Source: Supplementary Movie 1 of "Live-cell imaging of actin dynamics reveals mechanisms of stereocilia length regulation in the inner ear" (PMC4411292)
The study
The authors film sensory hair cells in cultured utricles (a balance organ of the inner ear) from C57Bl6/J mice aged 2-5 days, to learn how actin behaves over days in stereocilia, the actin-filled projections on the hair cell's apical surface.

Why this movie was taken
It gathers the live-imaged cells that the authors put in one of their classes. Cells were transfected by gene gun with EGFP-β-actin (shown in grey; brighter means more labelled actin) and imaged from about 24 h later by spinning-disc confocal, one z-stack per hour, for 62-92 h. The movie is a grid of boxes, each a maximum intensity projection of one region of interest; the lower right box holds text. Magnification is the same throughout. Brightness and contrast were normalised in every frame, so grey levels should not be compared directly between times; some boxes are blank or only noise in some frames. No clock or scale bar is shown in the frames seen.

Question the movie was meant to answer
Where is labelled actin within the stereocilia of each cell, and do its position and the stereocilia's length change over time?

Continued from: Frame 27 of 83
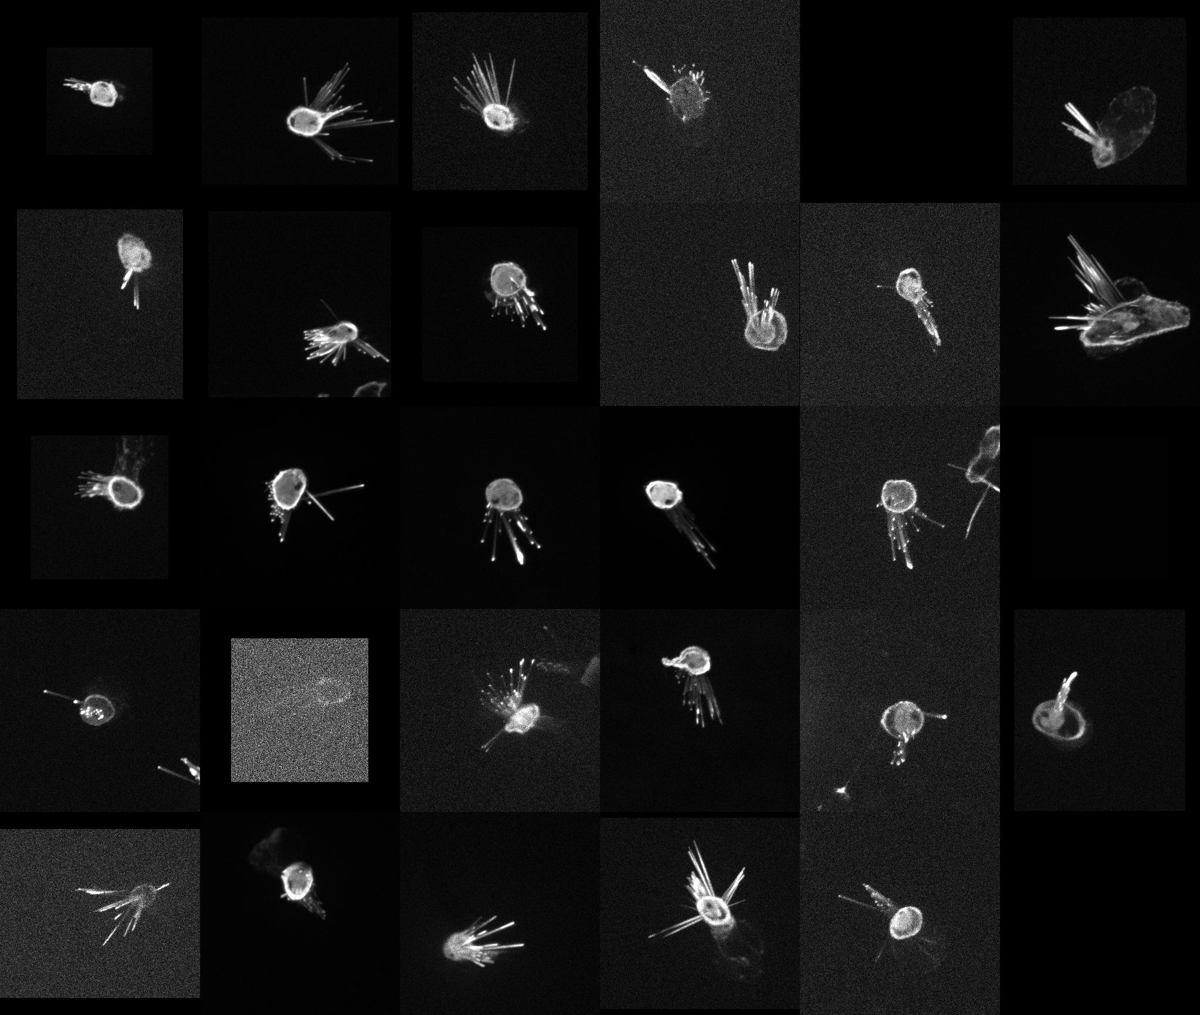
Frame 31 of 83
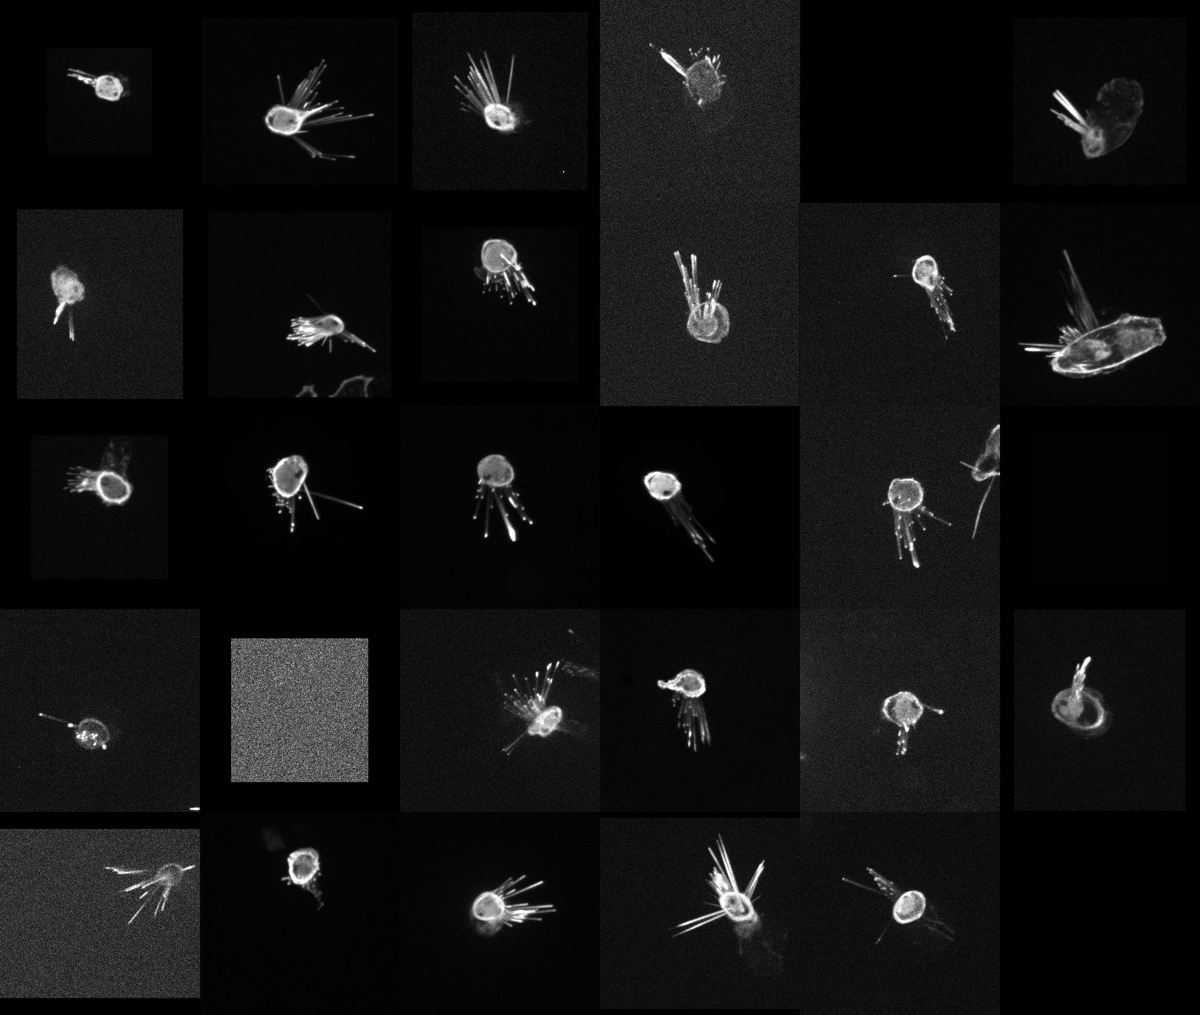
Selected stereocilia go on adding actin at their tips while spots elsewhere stay compact, now about 30 hours in. The labelled end of the third third-row cell reaches about 12% further than at the start, above a shaft that is no brighter, although a two-day treadmill would have replaced over 60% of each core. In the fifth cell of that row, a shorter stereocilium lying against the tallest one brightens at its tip and its labelled zone begins to extend distally, probably the start of its elongation.

The second third-row cell's two long projections swing together toward the shorter stereocilia, staying straight and roughly the same length. This fits stiff, crosslinked cores pivoting at their bases, or tilt of the whole cell top, rather than actin assembly.

The second bottom-row cell's rounded body crumples into a bright clump within two hours and then moves away from the apex, whose bundle remains. Injury of the body is probable, though the apex shows that its actin is more durable.

The last second-row cell's tall stereocilia blur and dim in the final hour as its apical outline becomes complete. Loss of filaments is unlikely that fast and selectively; movement during the scan or tilting out of depth is more probable.

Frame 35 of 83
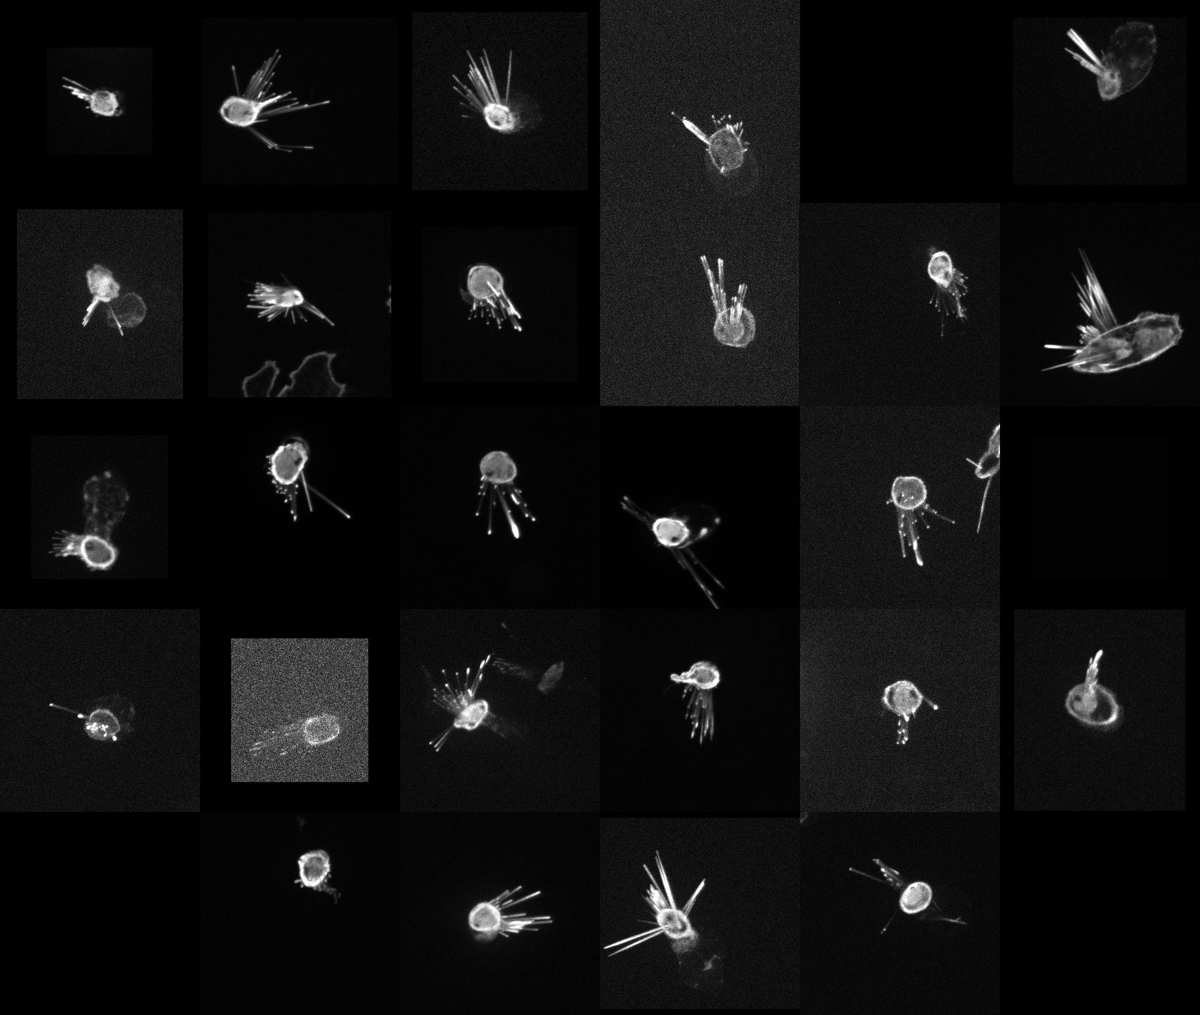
Tip-limited growth continues in a few stereocilia while most hold their length, now about 34 hours in. In the fifth third-row cell, the newly labelled zone beside the tallest stereocilium extends distally while its basal edge stays where it began. Label that spreads only toward the tip is what tip elongation predicts, and the opposite of a treadmill. In the third third-row cell the spots remain distal over dim shafts, and in the third top-row cell the flank stereocilium has continued to lengthen.

The last second-row cell's tall stereocilia sharpen again without a clear length change, supporting motion or tilt over filament loss. The second fourth-row cell re-emerges from noise by the third hour with spotted stereocilia, so its absence was not loss of the bundle.

The first third-row cell's body comes into view in the final hour only because the region was recentred; it had lain outside it. The fourth third-row cell, after an earlier shift, now shows projections on the opposite side of its apex. Some stereocilia probably swung across as it tilted, or came into depth; growth to that length in an hour is unlikely.

The splayed bottom-row bundle's region is now blank, so its fate is unreadable.

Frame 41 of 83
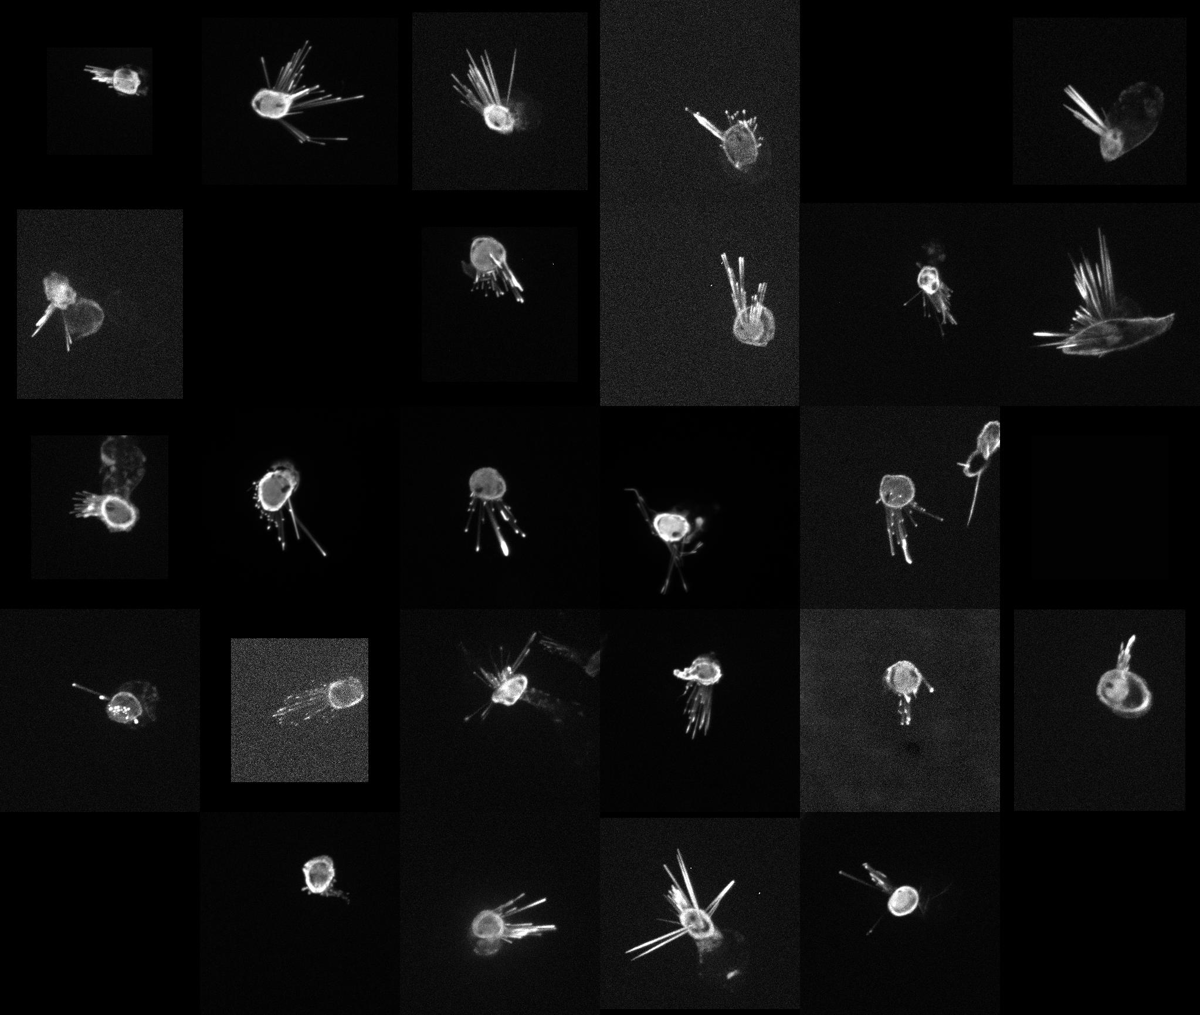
At about 40 hours, the surviving hair cells still add and keep labelled actin at distal ends. In the third third-row cell, the strongly labelled end now reaches about 15% further than at the start, while the nearby spots have scarcely moved and the shafts stay dim, although a two-day treadmill would have renewed over 80% of each core. In the fifth, the new labelled zone lengthens until it meets the tip label of the tallest stereocilium, so the two now read as one broad labelled end at unchanged overall reach.

The second second-row cell, however, loses its whole bundle and cell top within the first hour, leaving a few specks and a faint smudge. Its labelled neighbours stay sharply outlined, so a simple shift of the imaged field is less likely than death, extrusion or detachment of the cell. Their apparent brightening probably reflects normalisation once the bright cell is gone. The fifth cell in that row may follow: its apex shrinks and debris appears beside it in the last hour or two.

After the fourth hour, the fourth third-row cell's long projections look shorter and cross one another, and one on the opposite side bends. Tilt could foreshorten them, but the bend also raises the possibility of damage.

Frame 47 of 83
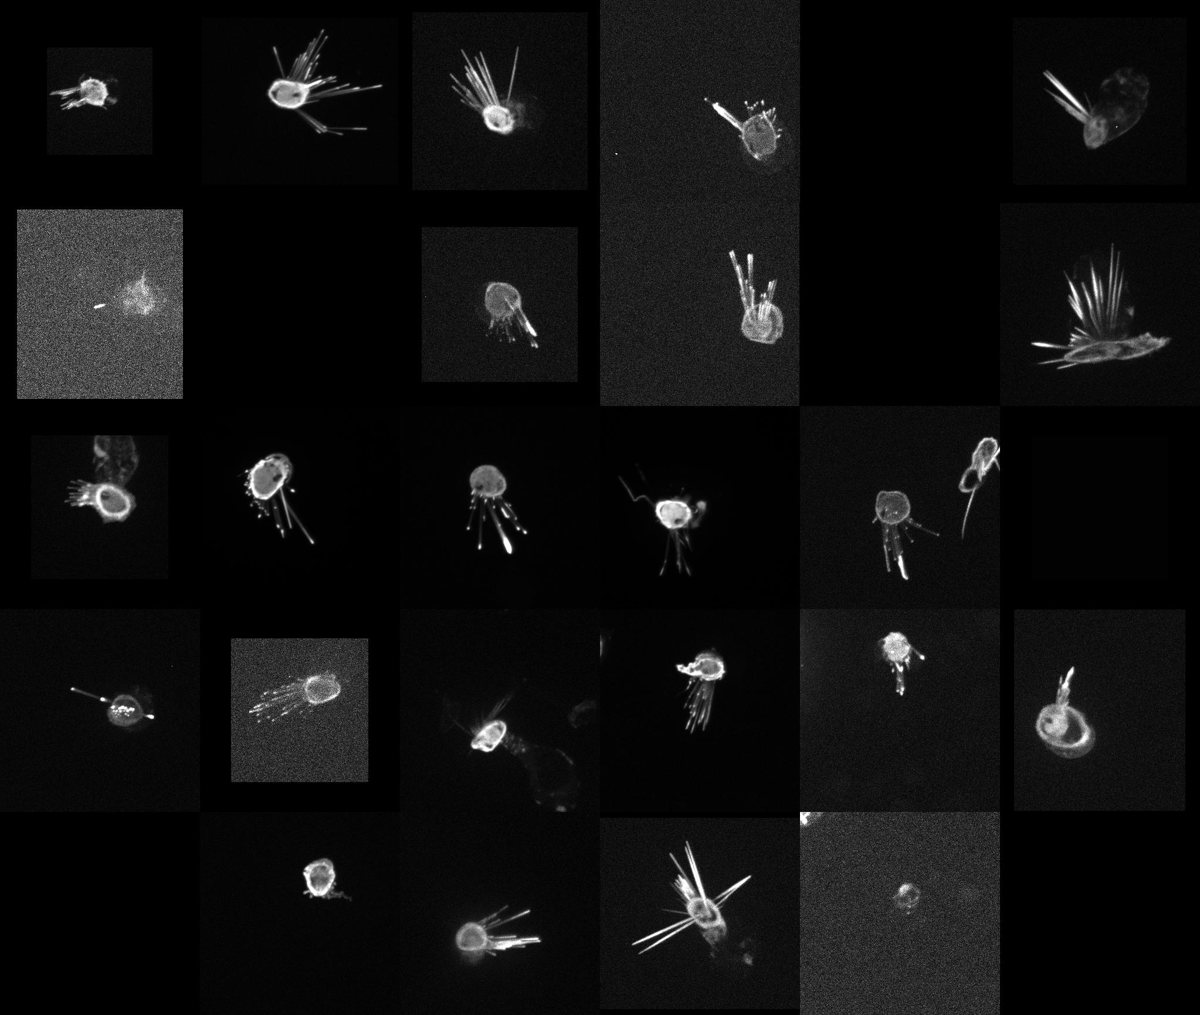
Two hair cells now collapse, while the survivors keep tip actin in place about 46 hours in. The first second-row cell shifts by the fourth hour, rounds into a compact bright body with stubs by the fifth, and by the sixth leaves a ragged smudge and one detached rod. The last bottom-row cell's apical ring shrinks to a small bright mass over four to five hours, then leaves a faint round remnant without visible stereocilia. Condensation before loss fits death or extrusion, probably with contraction of cortical actin, better than a depth shift. The surviving rod suggests the crosslinked core can outlast its cell briefly.

In the third third-row cell, spots remain distal above dim shafts and the strongly labelled end continues to edge outward, about 17% beyond its starting reach, although a two-day treadmill would have renewed nearly the whole core. That is difficult to reconcile with treadmilling, but fits slow addition at the tip. The fourth third-row cell's lower projections uncross, consistent with pivoting, but its opposite projection kinks more sharply, strengthening the case for damage there.

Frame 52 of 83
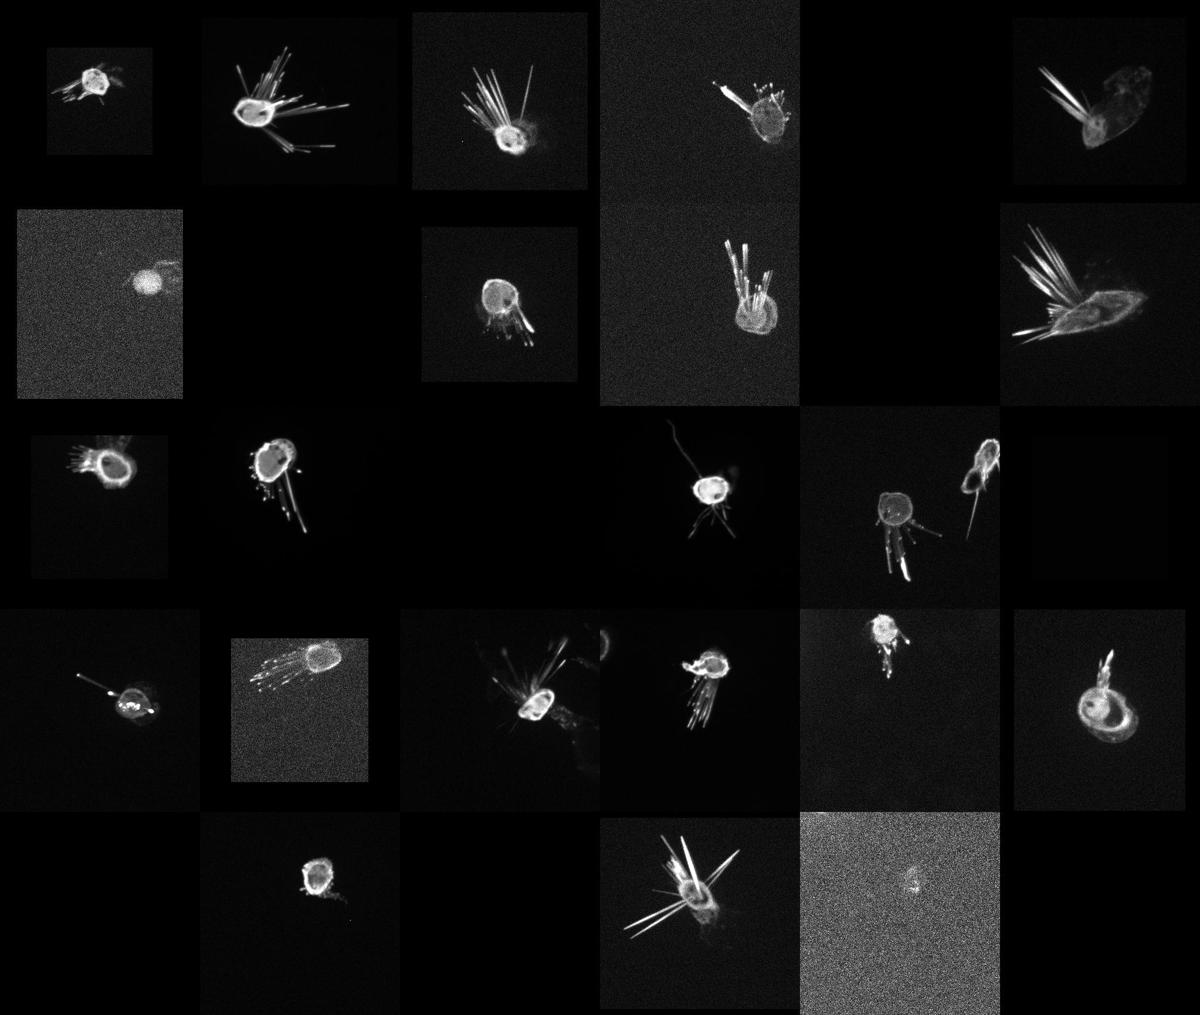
The surviving hair cells still confine new actin to distal ends as the movie passes the length of one proposed two-day treadmill cycle. In the third third-row cell, by its last view at about 50 hours, the strongly labelled stereocilium reaches about 19% further from the cell top's centre than at the start, its immediate neighbours only 1–7% further, and the shafts are still dim. In the third top-row cell, the flank stereocilium has grown by about 85% since 10 hours and now reaches as far as the tall central ones, while shorter stereocilia of the same bundle have not grown. This is asynchronous elongation over a core that does not fill with label from the tip downward.

The dying first second-row cell condenses from a ragged smudge into a smooth round body, and its surviving rod is lost within about two hours, so any persistence of that core was brief.

The third fourth-row cell's stereocilia fan into view as its cell body fades, which fits tilting rather than growth. The last second-row cell's apex and bundle turn together. The fourth third-row cell's kinked projection appears straight after the cell jumps and kinks again later, so reversible bending or motion during the scan is likelier than lasting damage.

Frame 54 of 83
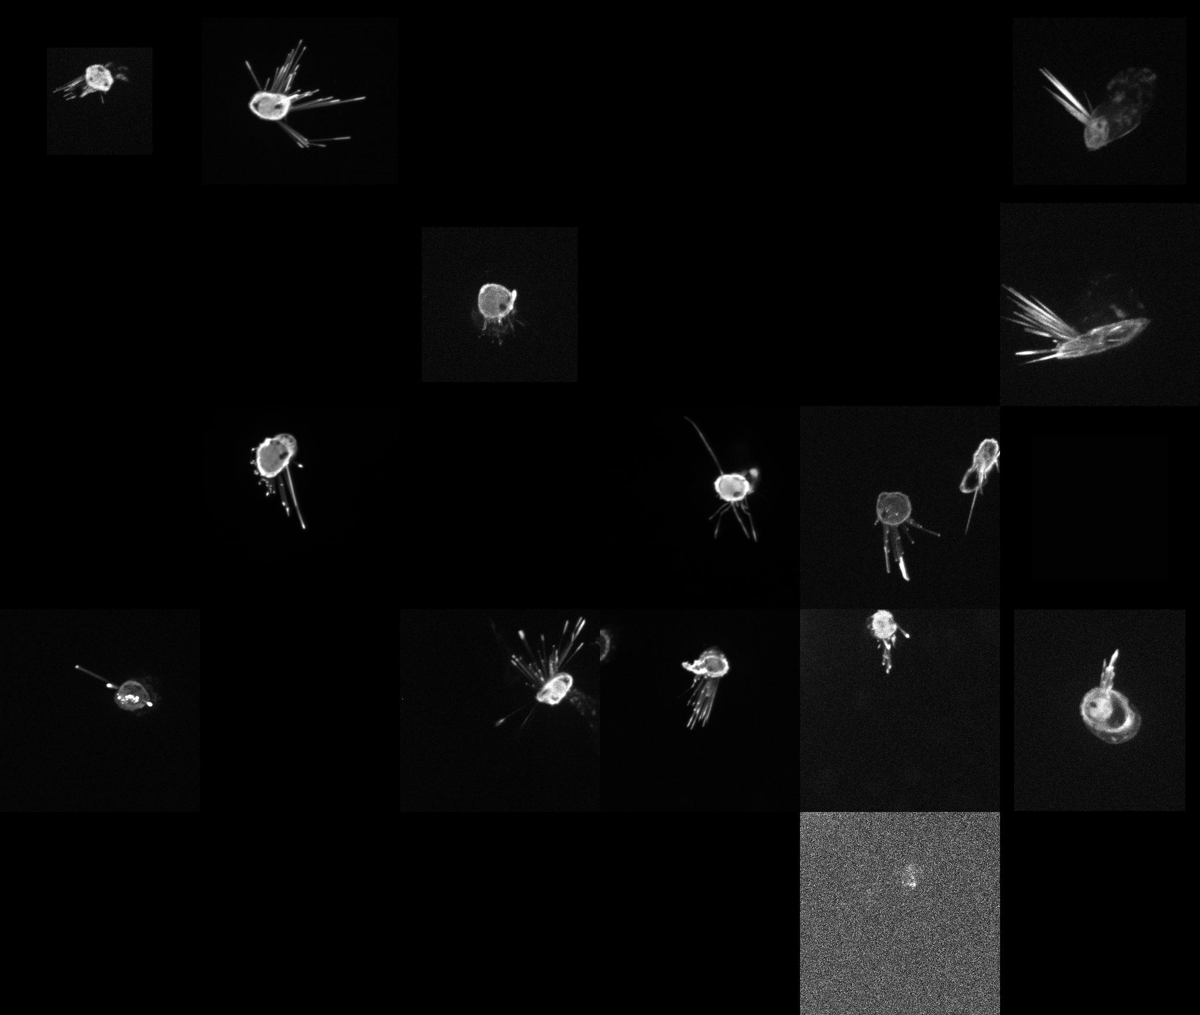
The surviving hair cells hold actin at their stereocilia tips past the two-day mark, at about 53 hours. The second third-row cell is now the clearest test: its short stereocilia keep separate distal spots above dim shafts, and its long filled projection keeps its length. That supports a stable core with exchange near the tip.

The third second-row cell is the exception. Its brightest, longest stereocilium shortens in view in the first hour and by the second is a bright stub against the apical edge, while shorter neighbours still project. Whole-cell tilt would probably foreshorten them all, so that stereocilium may have pivoted toward the viewing axis or folded; true shortening cannot be excluded.

The last second-row cell's apex narrows as its bundle swings lower, consistent with turning. The small bright body at the edge of the fourth third-row cell, present since about 33 hours, brightens again; it is possibly a bleb or debris that turns in and out of view.

Eight regions go blank in the same hour, most likely because recordings ended, not because cells died together.

